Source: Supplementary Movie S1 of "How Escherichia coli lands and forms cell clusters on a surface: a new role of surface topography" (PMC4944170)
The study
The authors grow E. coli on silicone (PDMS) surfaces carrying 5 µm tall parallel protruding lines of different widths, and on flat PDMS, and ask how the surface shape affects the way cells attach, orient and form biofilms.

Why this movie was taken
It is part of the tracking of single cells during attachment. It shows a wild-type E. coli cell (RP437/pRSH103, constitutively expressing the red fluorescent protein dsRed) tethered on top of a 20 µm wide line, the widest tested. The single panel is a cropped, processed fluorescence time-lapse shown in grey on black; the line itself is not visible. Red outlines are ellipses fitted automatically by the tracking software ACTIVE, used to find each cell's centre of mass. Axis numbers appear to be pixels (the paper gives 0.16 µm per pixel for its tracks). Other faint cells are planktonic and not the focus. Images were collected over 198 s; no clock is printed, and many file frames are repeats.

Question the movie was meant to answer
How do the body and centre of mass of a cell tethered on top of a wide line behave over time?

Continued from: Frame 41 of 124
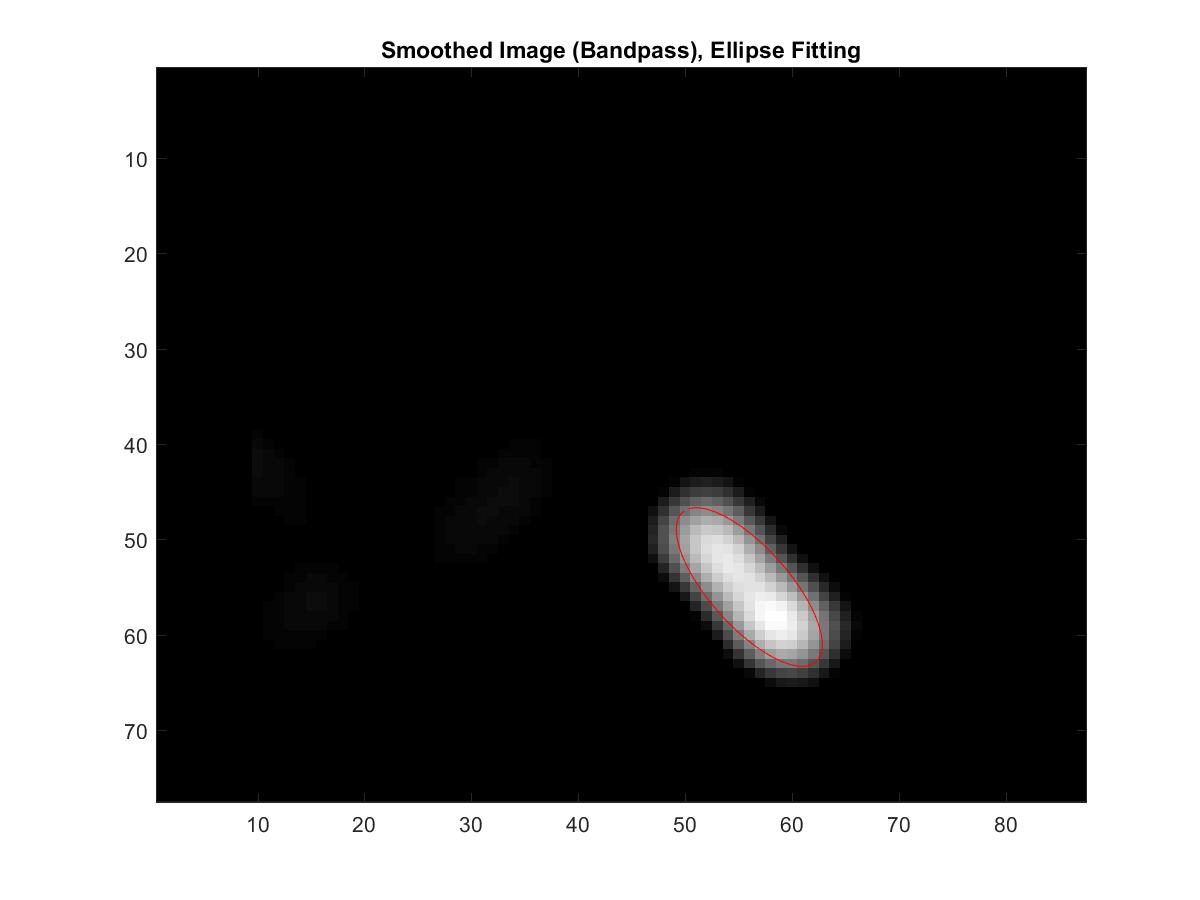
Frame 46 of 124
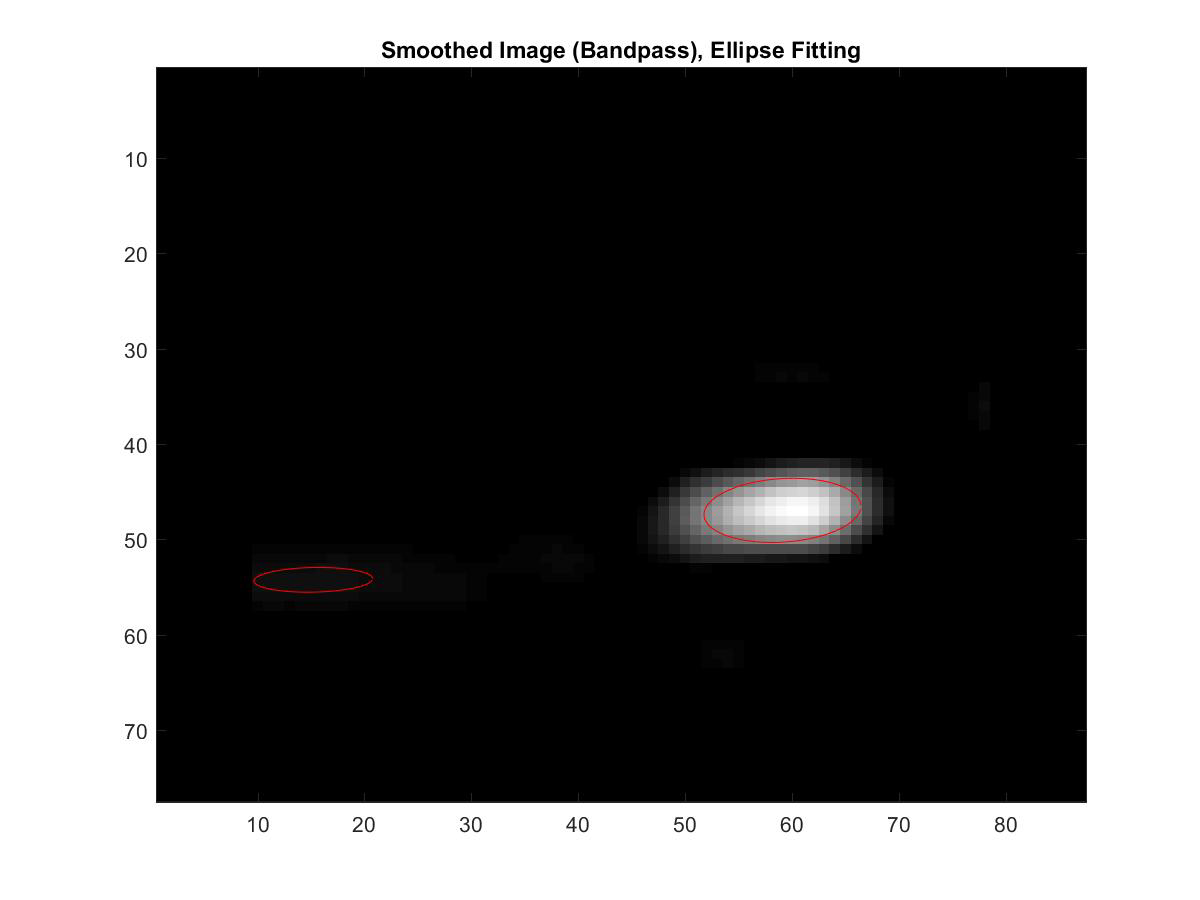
The cell keeps its polar tether through another reversal, then swings in one apparent direction. It turns about 20° one way, roughly 50° back, then forward by about 20°, 35° and 25–30°, sweeping some 85° in those last three steps. The held pole stays within a few tenths of a micrometre, while the centre of mass moves about 0.6–1.2 µm per step along the arc. The narrow rocking seen earlier was therefore temporary. A motor reversal followed by halting rotation would fit, but so would passive swinging or hidden whole turns.

The body probably also tilts. Its fitted length reaches about 3.4 µm, with dsRed spread along both halves, then falls to about 2.4 µm as the held end dims and broadens. Motion about the tether should blur the free end most, so defocus of the held end is more likely here. The last ellipses miss this dim end, exaggerating the shortening and placing the tracked centre slightly too far outward.

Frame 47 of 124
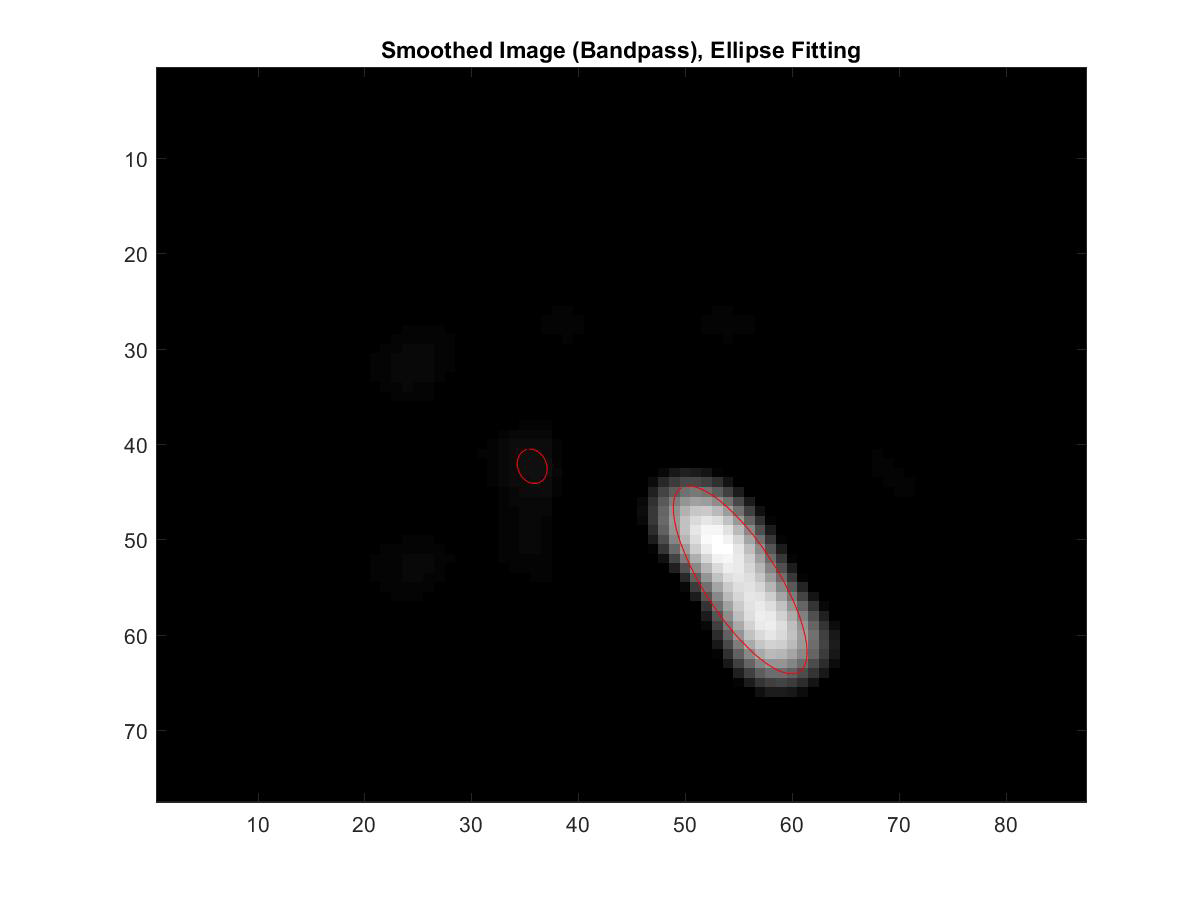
The cell makes another wide swing about its polar tether and at the same time comes level again, so the attachment still lets the body both turn and tilt. The free end sweeps about 60° (or the complementary way round), carrying the centre of mass roughly 1.3 µm, while the held pole stays within about half a micrometre of its usual place. A motor-driven turn, a passive swing with help from flow, or hidden whole turns would all fit this one step.

The fitted length jumps from about 2.4 to 3.5 µm, and the held half, dim a moment ago, is now slightly the brighter of the two. Growth or dsRed synthesis cannot act this fast, so this supports the earlier reading that the held end was out of focus and missed by the ellipse. Part of the centre's apparent shift therefore comes from the fit recovering that end. The faint dip between the halves shows no clear constriction, so it is weak evidence for division.

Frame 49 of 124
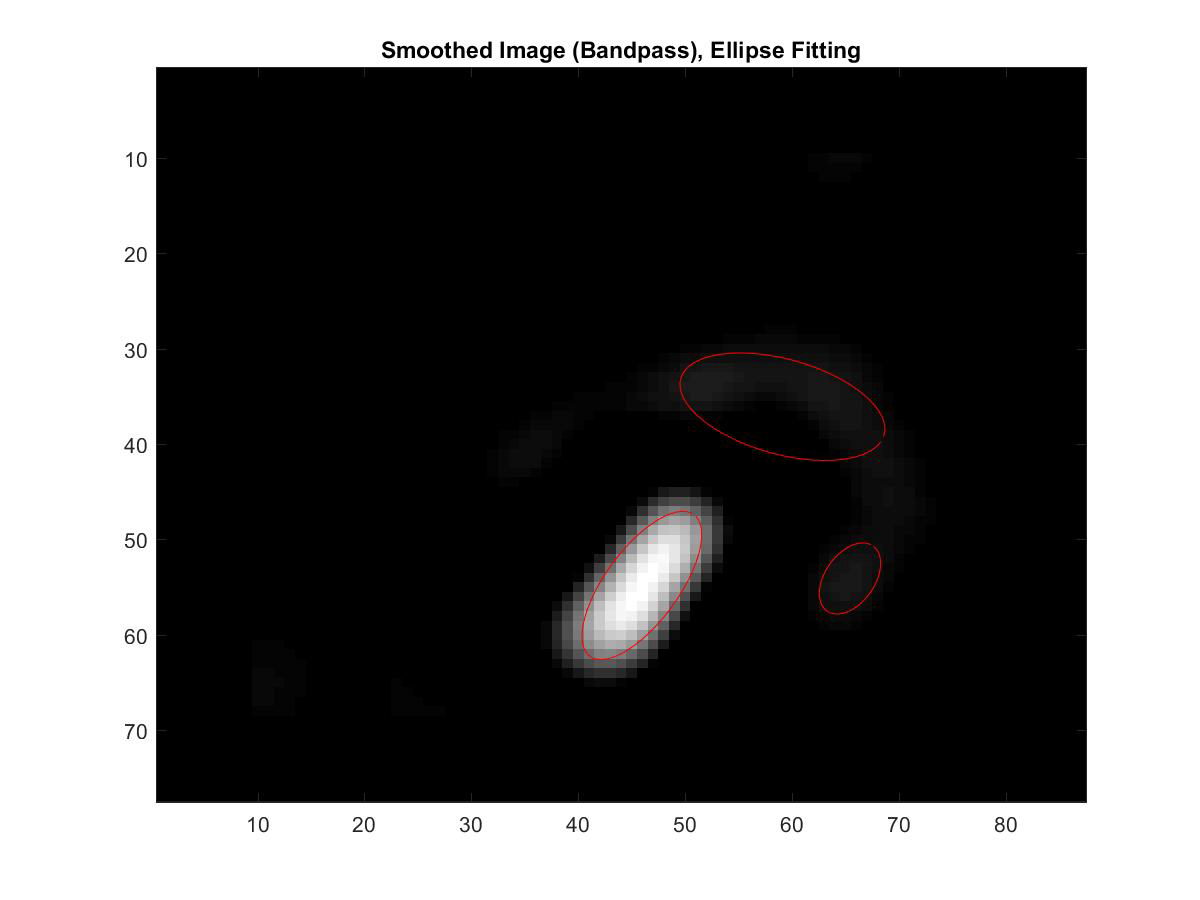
The cell turns steadily about the same polar tether, its free end swinging about 30° and then 33° in one apparent direction. The held pole shifts by only about 0.4 µm and then barely moves, so the centre of mass follows an arc of roughly 0.8–0.9 µm per step. Two nearly equal steps would suit slow motor-driven turning against surface drag, but passive swinging or hidden whole turns remain possible.

The body still seems to rock as it turns: the fitted length falls from about 3.5 to 3.2 and then 2.8 µm, while the dsRed peak moves from the held half to the free half and then nearer mid-cell. The shallow dip is gone, again giving no support for division.

A faint curved streak again arcs around the held pole on the side away from the body, 2–3 µm from the pivot and so at about the free end's reach. Similar fainter streaks lay in nearly the same place when the cell pointed this way or beyond it earlier, which weakens the idea of chance planktonic cells. The tethered cell may have swept briefly round during the exposure before stopping at this heading, or the image filter may have shaped background haze into a rim around the bright cell. The streak alone cannot decide between them.

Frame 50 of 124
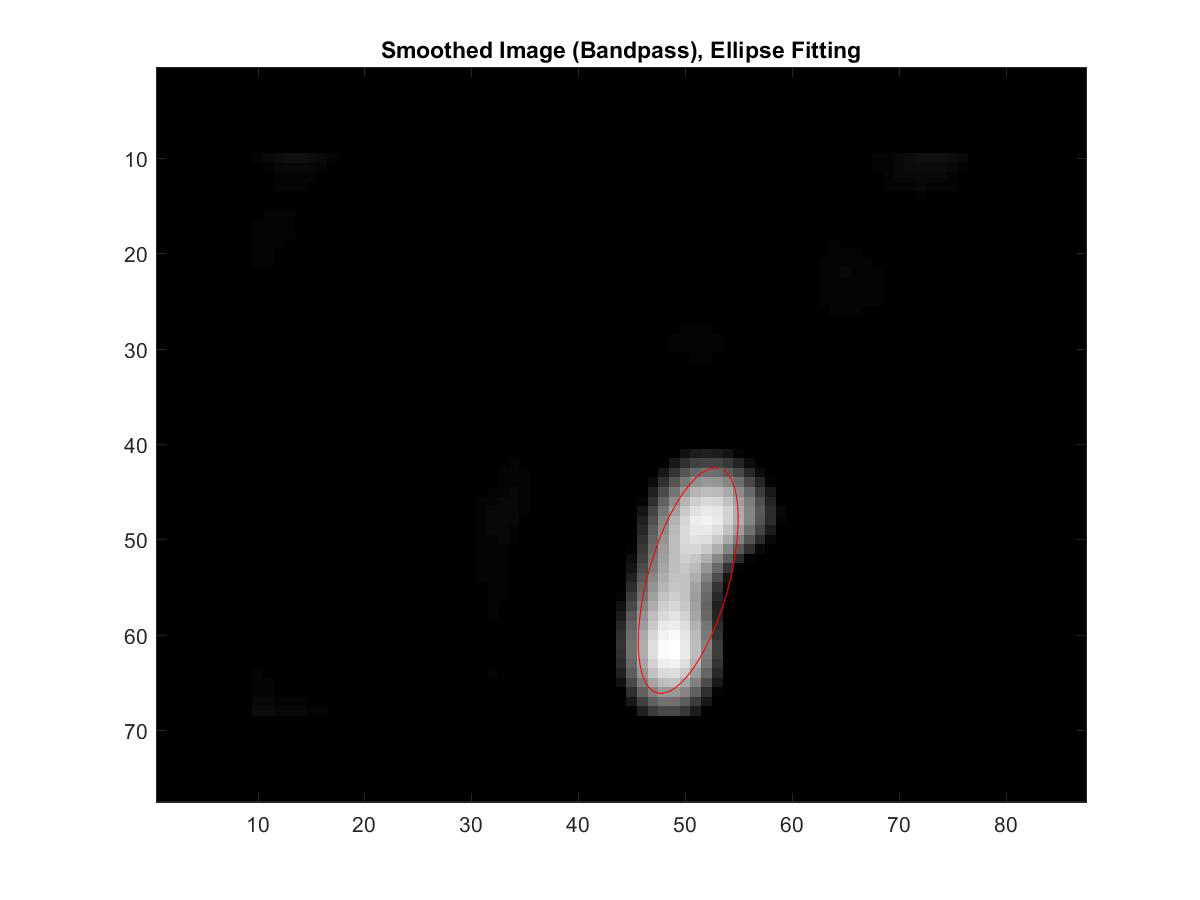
The cell stays tethered and its free end swings only about 20–25°, but it probably also moves during the exposure rather than simply stepping to a new heading. Its centre of mass shifts about 0.7 µm, while the held end appears to reach some 0.8 µm farther out and the fitted length jumps from about 3.0 to 3.9 µm, too fast for growth.

The held end has become a broad dsRed spot that bulges to one side, centred close to the usual anchor point. A rod that sweeps briefly around its pole and then lingers at one heading could leave this pattern, because the region near the pivot overlaps itself while the passing free end spreads thin. If so, the anchor has not moved and the extra length is apparent. A compliant tether that lets the held end sway, an anchor slightly inboard, or a planktonic cell crossing the held end remain alternatives.

The dimmer middle and one-sided notch could also suggest early division, but similar dips have vanished before.

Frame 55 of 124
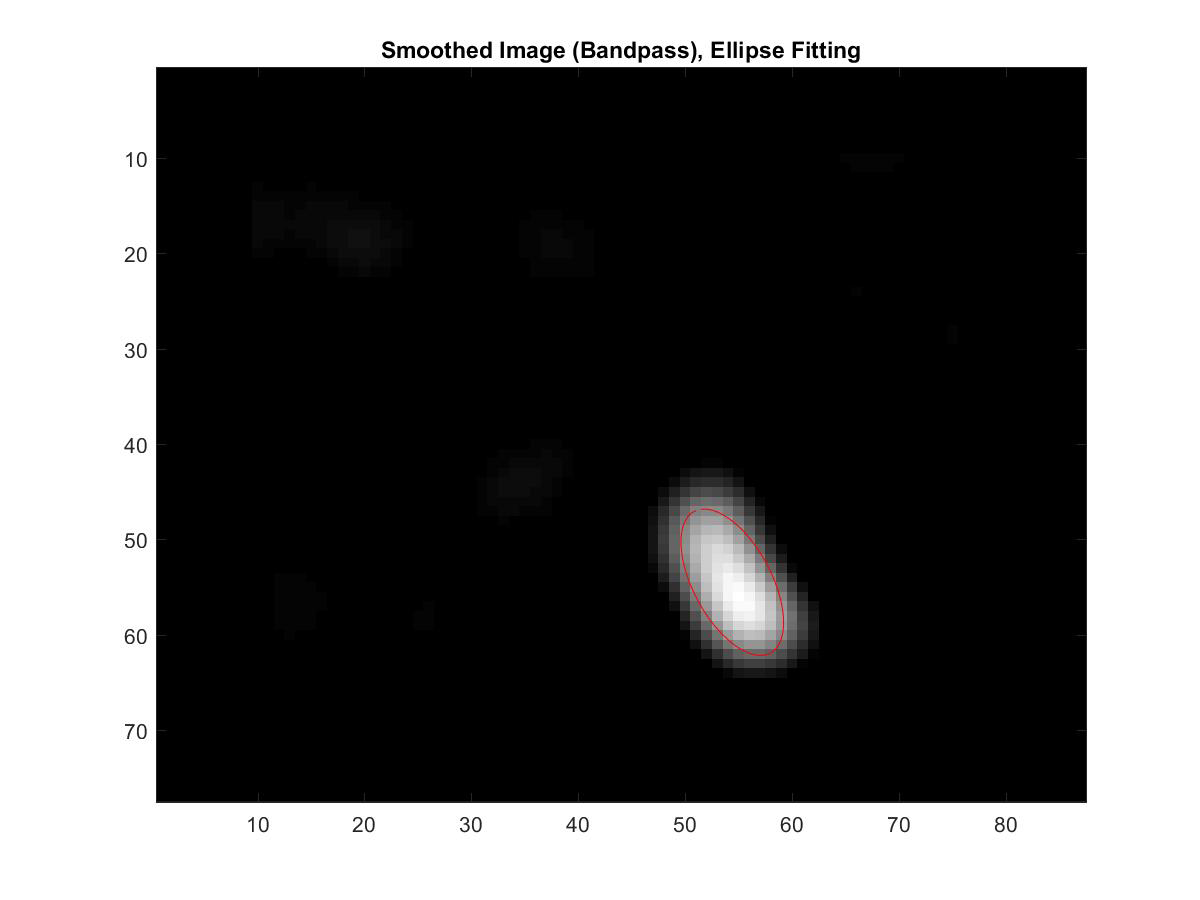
The cell stays on its polar tether and swings within a narrow arc, so its attachment again seems to restrain rotation. The body turns about 27° one way and 18° back, then keeps its heading for one step before swinging about 25° and almost stopping. All these headings fall within about 40°, which a freely spinning motor would seldom give. Passive rocking about a springy tether or short motor reversals fit better, and the centre of mass moves only about 0.2–0.7 µm per step.

The held end's bulge and apparent outreach vanish at once, so the anchor did not move and the notch in my last note was not early division. Motion during the exposure or a passing cell remains possible.

While the heading holds, the fitted length drops from about 3.5 to 2.7 µm, then stays short, with the held end dim and broad. The rod has probably tipped out of plane. The ellipse overstates the change because it misses part of that dim end, but the whole dsRed outline also shortens, by about half a micrometre, so the tilt is moderate rather than negligible.

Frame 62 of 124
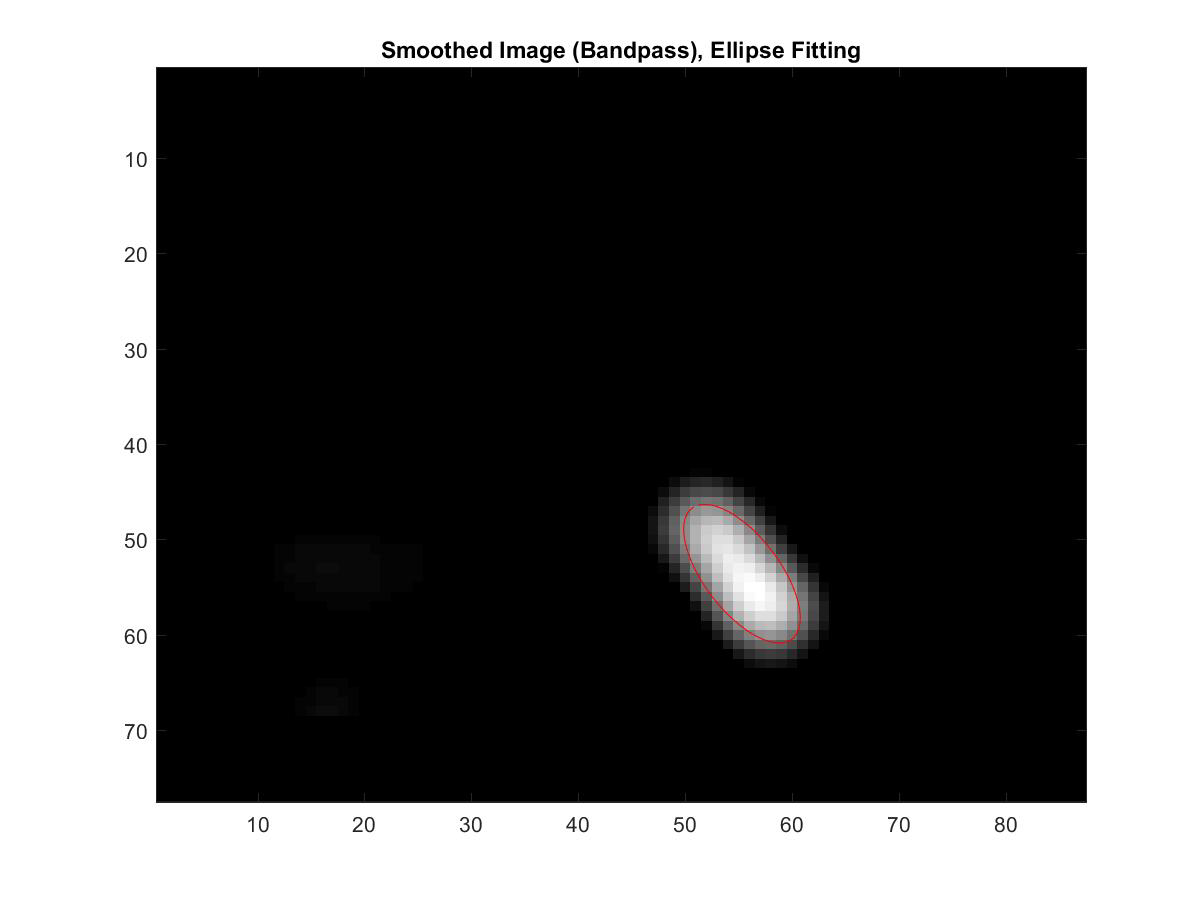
The cell keeps rocking about its polar tether within a limited arc, extending the restricted swinging of the last stretch. Its free end hardly moves for two steps, then alternates: about 17° one way, 30° back, 45° forward and 10° further, then 25° back. The held pole stays within about 0.3 µm, so the centre of mass only slides to and fro along a short arc, by about 1.1 µm in the largest step.

All eight headings lie within about 55°, so a motor turning the body steadily and stopping nowhere in particular is unlikely here. A tether that resists twisting may pull the cell back, with Brownian motion, flow or motor reversals supplying the swings; whole turns that end near a preferred heading are not excluded. The 45° reversal is larger than Brownian turning would often give between images, and shows that the rest of the body is not pinned.

The fitted length varies modestly (about 2.5–3.2 µm), and the held half brightens, dims markedly just before the 45° swing, then recovers. This suggests slight rocking through focus, and no lasting mid-body dip supports division.

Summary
An *E. coli* cell on a surface can be held at a single point while the rest of its body stays free. Cytoplasmic dsRed shows this cell held at or very near one pole, with the free body turning about it, through all 124 frames. Every frame is a different image, so they are about 1.6 s apart over the 198 s.

Wide swings of about 80–100° came early (frames 1–6, about 0–8 s). Reversals, near-still steps and renewed swings followed, with narrower rocking around frames 21–29, 36–40 and 51–62 (about 32–45, 56–63 and 80–98 s). Through frame 62 the free pole never pointed into one sector of about 115°, and its swings cancelled out. Similar to-and-fro motion lasted to about frame 82 (130 s). After that the cell went right round: the followed heading gains roughly three turns in one sense by the end, including one nearly unbroken turn over frames 106–117 (about 169–187 s). Changes in projected length and dsRed focus suggest that the body also tilted. The cell neither detached nor became pinned along its length, and it showed no lasting division constriction. A flagellar motor is the likeliest driver of the late turning. Brownian motion could supply small rocking steps, but hardly the 60–100° ones.

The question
The movie largely answers this. On the wide line, the body pivots about one pole and intermittently tilts. The centre of mass keeps to a circle roughly a half-length in radius (1.3–1.5 µm, departing from it by about 0.2–0.25 µm), usually moving 0.2–2 µm per step. Only arcs of that circle are visited in the first half (frames 1, 10, 29, 46 and 62); the full circle is covered late (frames 106–117). The circle's centre creeps by about 0.9 µm over the movie, which could be stage drift or slow movement of the anchor. In the companion movie of cells on the edge of a narrow line, the centre instead wanders irregularly over about 4 by 5.5 µm within 41 s, assuming the same scale. The contrast suits an effect of topography, but two short movies cannot establish it. Rotation speed and sense remain uncertain, because whole turns between images could be missed.

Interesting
First, the cell passes from restricted swinging to net rotation. An attachment that resists twisting, perhaps several bonds at one pole, may have loosened, or the motor may have reversed less often; I am moderately sure of the pattern but not the cause. In other work, bacteria are held by multiple tethers that detach and re-attach [PMC5491521]. Imaging at 100 frames per second or more, with Δ*motA*, Δ*cheY* and Δ*fliC* mutants and a proton-gradient uncoupler, would separate these.

Second, projected length and dsRed brightness along the cell change within one step (frames 9, 46–47). The body probably tips through focus on a compliant tether. I am fairly confident of tilt, less so of its size, since ellipse fitting and motion during exposure exaggerate it; fan-shaped bodies in frames 82 and 86 suggest that the cell can move within one exposure. Fast three-dimensional or TIRF imaging with a membrane label would measure it.

Third, one polar attachment persists for 198 s without visibly spreading along the body. That pole may carry the sticking flagellum or more adhesins, and surface contact may not soon lead to firm attachment. This is tentative from one cell. Labelled flagella and fimbriae, *fimA* mutants and pole-age tracking across many cells would test it.

